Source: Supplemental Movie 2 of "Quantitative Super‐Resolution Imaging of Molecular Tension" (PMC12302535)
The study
The authors develop a fluorescence method to map the size of the pulling forces that single integrins exert on their substrate in living cells. Cells sit on a surface coated with DNA hairpin probes carrying an RGD peptide, which integrins bind; a hairpin opens when pulled hard enough, and a fluorescent DNA imager then binds it.

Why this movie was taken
It belongs to the first checks that cells form adhesions on the probe-coated surface, and is cited with Movie 1 where the paper discusses paxillin, a focal adhesion protein. The caption gives only the movie number. The signal is most likely GFP-paxillin overexpressed in a living CHO-K1 (Chinese hamster ovary) cell, as in the paper's confocal figure, but the cell line, marker and microscope mode are not stated for this file, and another label such as actin cannot be excluded. One panel, one channel, in false colour, probably dark purple for low and yellow for high intensity. No drug treatment is mentioned. Frame interval, duration and scale are not given.

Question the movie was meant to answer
How is the labelled protein distributed in the cell, and does that distribution change over time?

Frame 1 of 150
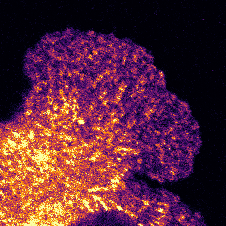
The cell is gripping an RGD-coated surface with integrins, and the labelled protein, probably GFP-paxillin, marks where adhesion complexes gather behind them. In other adherent cells, Arp2/3-driven actin polymerisation pushes out a thin lamellipodium, and integrins that bind ligand beneath it recruit talin, paxillin and kinases into small nascent adhesions. Most of these disassemble within about a minute or two. Those coupled to actin bundles and pulled by myosin II elongate into focal adhesions along the direction of force. Here the hairpin probes supply the ligand, so the movie tests whether cells build and remodel adhesions on them; it reports protein location, not force.

The cell already looks spread and polarised, with broad, scalloped lobes fanning out from the cell body, separated by a cleft. The lobes hold a dim, grainy signal with scattered small puncta, some perhaps young adhesions, though the noise makes single spots uncertain. Elongated streaks lie farther back, at the lobe bases and near the cleft, as expected for mature adhesions under tension, although actin bundles could look similar if actin is the label. The brighter cell body probably reflects more unbound protein in a thicker cytoplasm. One frame cannot show whether the lobes are advancing.

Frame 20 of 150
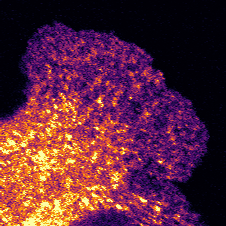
The cell is extending its front unevenly: the side lobe and the tip of the upper lobe move outward, while the margin between them barely shifts. Actin polymerisation probably outpaces retrograde flow where the edge advances, with new integrin-RGD bonds helping to hold the gained ground. The newly covered zone is only about half as bright as the older lobe and lacks obvious large adhesions, consistent with thin lamellipodium whose mature adhesions lag behind the edge.

The cleft closes from its inner end outward, like a zip, until dim cytoplasm leaves only a notch at the margin. The flanking lobes probably spread into the gap; they could be overlapping, and fusion of membrane is not needed to explain it.

Behind the advancing front, labelled streaks already creep the other way: those below the cleft and behind the margin between the lobes shift slightly toward the cell body. Structures coupled to rearward-flowing actin would move like this, although actin itself is not identified and force is not reported. The streak at the side lobe's base dims at its outer end while its inner part remains, so turnover there is at most partial, and the bright cluster at the cleft base persists. Fine puncta in the lobes flicker too much to time their lifetimes.

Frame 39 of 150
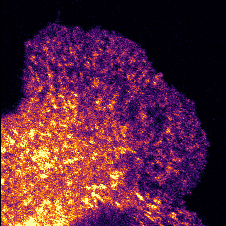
The cell has shifted from pushing its whole front outward to filling indentations along it. The outermost margin of the side lobe hardly moves, while its lower corner spreads into the cleft, leaving a shallower notch, and the dent between the side and upper lobes smooths out. Protrusion and retrograde flow are probably near balance at the outer margin, with net spreading continuing at the flanks. At the tip of the upper lobe, a small nub gives way to a thin, faint thread that lengthens outward while the margin around it stays put. It is probably a filopodium, since a retraction fibre would need the margin to retreat.

The labelled structures in the lobes keep drifting toward the cell body while the edge holds or advances. The oblique streak beside the cleft, the streak behind the margin between the lobes and the grain of the side lobe all move inward by a similar small amount, which fits a network treadmilling rearward beneath the membrane, with adhesions slipping along it or the label riding on it. The cluster at the cleft base and the bright patch at the side lobe's base persist, moving less, as the flow would slow where it meets the body. Neither maturation nor load can be read from this.

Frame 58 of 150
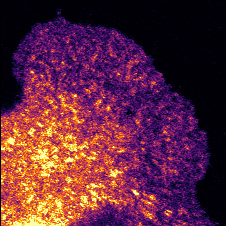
The cell has redirected protrusion to the far flank of its upper lobe, away from the side lobe. That flank swells progressively into a rounded, dim sheet, probably thin lamellipodium driven by renewed actin assembly. A short streak at the old flank margin stays put as the edge passes it and becomes slightly brighter. This fits an adhesion fixed to the RGD surface, left behind by the front and beginning to strengthen, although an actin bundle remains possible.

The faint thread's end nearly holds position while the margin at its base advances, shortening the exposed part. This favours a filopodium being overtaken by lamellipodium over a retraction fibre.

The cleft keeps filling as the lower lobe advances, while the side lobe's outer margin gains little. Beside the cleft, the oblique streak and a patch farther out move inward together, and the texture of the side lobe and of the shoulder between the lobes also flows toward the body. Because the motion is shared and points inward from each side, movement of the whole cell cannot explain it; rearward actin flow carrying slipping adhesions probably does. The flank streak is the exception, holding its place while its neighbours flow, and patches deeper in the body move less too.

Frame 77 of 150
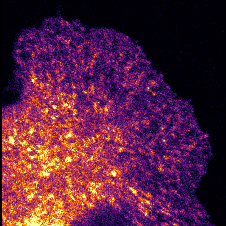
The cell has shifted protrusion from the upper lobe's far flank to its tip. The flank stops gaining ground, while the tip bulges around the thread's base and the margin just toward the side lobe dips inward. Such local push and retreat probably reflects uneven actin assembly against retrograde flow. The thread briefly lengthens again as the tip advances, further support for a filopodium. The side lobe creeps outward slightly, and cleft filling nearly stalls. A very faint haze enters the indentation behind the far flank, perhaps a thin sheet or out-of-focus membrane.

The streak left at the old far-flank margin brightens further and lies only slightly farther inward, although the label elsewhere dims a little. Strengthening of an adhesion behind a paused edge would look like this, with recruited paxillin raising the signal.

Beside the cleft, the oblique streak and the outer patch keep moving inward at a similar pace, so carriage or sliding along the flow explains them better than growth at one end alone. The side lobe and shoulder textures flow toward the body in the same way.

Deeper in the body, the large cluster and its neighbour persist with little change in contrast, so no turnover is evident there. The slow overall dimming probably includes bleaching.

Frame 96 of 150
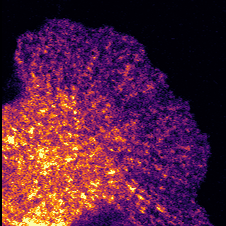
The cell now gains ground mainly at the shoulder between its two lobes, which had been dipping inward. That margin pushes out modestly, while the upper tip stalls and the far flank and side-lobe front hold or retreat slightly. Actin assembly probably outpaces retrograde flow only at the shoulder. A short streak behind the shoulder becomes distinct and drifts inward as the margin moves away, so the gap between them opens from both sides. It may be an adhesion that strengthens while slipping on the RGD surface, or a bundle carried by the flow. The tip's thread fades and almost vanishes; withdrawal or loss of focus could explain this.

Along the stalled margin of the far flank, label gathers into a second short streak outside the earlier one. The earlier streak hardly moves and stays bright. A pause of the edge would give a young adhesion time to recruit paxillin, which is a plausible cause here.

Beside the cleft, the oblique streak looks patchier, and these patches and the outer one continue inward together. Shared motion points to sliding or carriage along rearward actin flow, perhaps aided by myosin contraction, more than to growth of single adhesions. The deep clusters persist and shift much less.

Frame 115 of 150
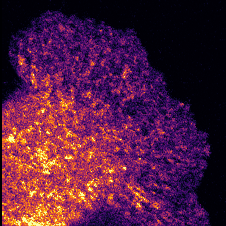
The cell resumes protrusion across its upper lobe, while the side lobe's outer margin stays nearly still. The far flank swells outward first, and the tip makes much of its gain later; the dent between tip and shoulder also fills. Actin assembly probably exceeds retrograde flow across this front, whereas the two stay balanced at the side lobe.

Behind the advancing flank, the outer of two streaks becomes brighter and more distinct; the inner was already strong. The outer one began near the margin and now lies inside it, having shifted only slightly inward. A young adhesion strengthening on RGD as the lamellipodium passes would look like this, with recruited paxillin probably raising the signal. The two streaks may mark successive stations of the edge, each left behind after a pause. The shoulder streak also strengthens, but it drifts inward several times faster than the flank pair, so the grip on the surface probably differs along the front.

Beside the cleft, the roughly parallel streaks continue inward. The outer patch travels faster than the inner end of the oblique streak and closes on it, as expected where rearward flow slows on meeting the body. The deep clusters move little, so remodelling remains mostly peripheral.

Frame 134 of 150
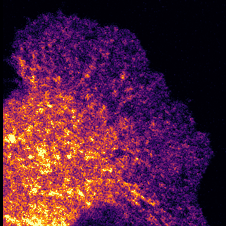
The cell reverses its latest advance at the upper lobe's far flank, which draws back modestly while the side lobe's foremost margin gains slightly and its lower corner retreats. Retrograde flow or contraction probably now outpaces actin assembly at the flank. The outer of the two streaks there stays almost fixed and ends up close to the margin again, as an adhesion bound to RGD would while the membrane withdraws. Faint threads beyond this flank may be retraction fibres, though filopodia are possible; a thread also stands out again from the tip, where the margin has not withdrawn.

Beside the cleft, the outer patch reaches the inner streak, and together they form a longer, nearly continuous band, with others becoming visible farther out. The inward flow probably carries separate assemblies together along a shared tension axis, and label may also fill in between them, as in adhesions growing along stress fibres; if the label is actin, these would be the bundles themselves.

The shoulder streak persists and keeps drifting inward. A faint diagonal streak in the upper lobe is also present through the interval and drifts the same way, so it is a lasting structure, although too weak to identify. The deep clusters still persist with little movement.

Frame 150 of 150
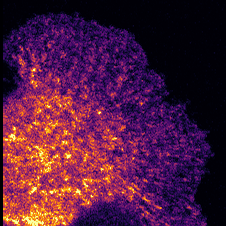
The cell reverses again at the upper lobe's far flank: after a brief hold, the sheet swells outward to the limit of the view, so the earlier withdrawal was one phase of a protrusion-retraction cycle. Actin assembly probably outpaces retrograde flow there again. The two streaks behind it stay almost in place as the margin moves away, favouring adhesions anchored to RGD. Elsewhere the front is near balance, with slight retreat along the side lobe's upper edge.

That balance is dynamic, because labelled structures behind the side lobe's nearly still margin go on flowing toward the body. Beside the cleft, the long bands move inward and remain largely continuous to the end, apart from graininess. The shoulder streak persists, and the upper lobe's diagonal streak stays faintly visible while drifting inward. The deep clusters keep their contrast and move little. Next to the cleft bands, the border of the smooth dim zone moves toward the cell centre together with the row of patches that edges it, perhaps part of the same contraction.

Over the movie, the label in the lobes is carried continuously inward while the flank pair resists this motion and deeper assemblies move slowly; the load on them remains unmeasured.

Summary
The cell holds the RGD surface through integrins, and the labelled protein, probably GFP-paxillin, marks the complexes behind them. Protrusion is probably driven by actin assembly outpacing retrograde flow; neither actin nor force is identified here. No time scale is given, so times are frames.

Between frames 1 and 39 the side lobe and upper tip advanced and the cleft between lobes zipped closed to a shallow notch. Protrusion then moved around the upper lobe: far flank (by 58), tip (by 77), shoulder (by 96), and flank and tip again (by 115). The flank withdrew by 134 and swelled again by 150, while the side lobe's outer margin gained little after 39.

Throughout, labelled structures in the lobes flowed toward the cell body even where the edge stood still or advanced. A patch beside the cleft travelled about a tenth of the view's width between 39 and 126. Two far-flank streaks resisted, moving about three to four times more slowly than streaks at the shoulder and cleft. The inner strengthened between 39 and 77 and the outer between 77 and 115, and both stayed almost in place through withdrawal and re-extension. Deep clusters persisted and moved little.

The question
The movie answers partly. The labelled protein is dim and grainy in the thin lobes, concentrated in streaks at lobe bases, beside the cleft and behind the far flank, and most intense in the cell body, where thickness probably adds signal (frames 1 and 150). Newly covered sheet is only about half as bright as older lobe. The distribution changes mainly at the periphery: dim sheet extends, flank streaks strengthen one after the other, and label in the lobes is carried inward, converging on the body from all sides, which stage drift cannot produce. Beside the cleft, an outer patch catches up with an inner streak and joins it in a longer band (by about 125). The body dims by about a fifth over the movie, probably from bleaching at least in part. Shared inward flow fits actin or adhesions slipping with it, whereas the nearly still flank streaks fit anchored adhesions, so the label remains undecided. Noise and the missing scales prevent lifetimes and physical rates, and tension is not reported.

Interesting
1. The far flank cycles in front of nearly stationary streaks (115 to 150), and each streak strengthened behind or along a paused edge. In spreading fibroblasts, filopodial adhesions matured only where the nearby lamellipodium cycled (PMC4167701). Anchored adhesions may likewise limit withdrawal and support the next advance here; I am fairly sure of the pattern, not the cause. Edge kymographs with paxillin and actin labels, then local adhesion or Rac inhibition, would test this.

2. Lobe structures flow inward while the flank pair barely moves. In other fibroblasts, paxillin adhesions slide slowly while features around them flow rearward (PMC2535565). The inward motion is clear; its cause is not. Uneven grip on the RGD surface is one guess, different flow speeds another. Photobleached marks within a streak would separate sliding from growth, an actin label would separate bundle from adhesion, and imaging hairpin opening under mild myosin inhibition would show whether load matters.

3. A smooth-edged dim zone beside the cleft streaks roughly doubles in visible area, its border moves toward the cell centre, and it dims more than the body does. It could be the nucleus excluding the protein, or a thin or raised region of the cell. Its growth in view is clear, its identity is not. A DNA dye, a membrane label and a z-stack would identify it.

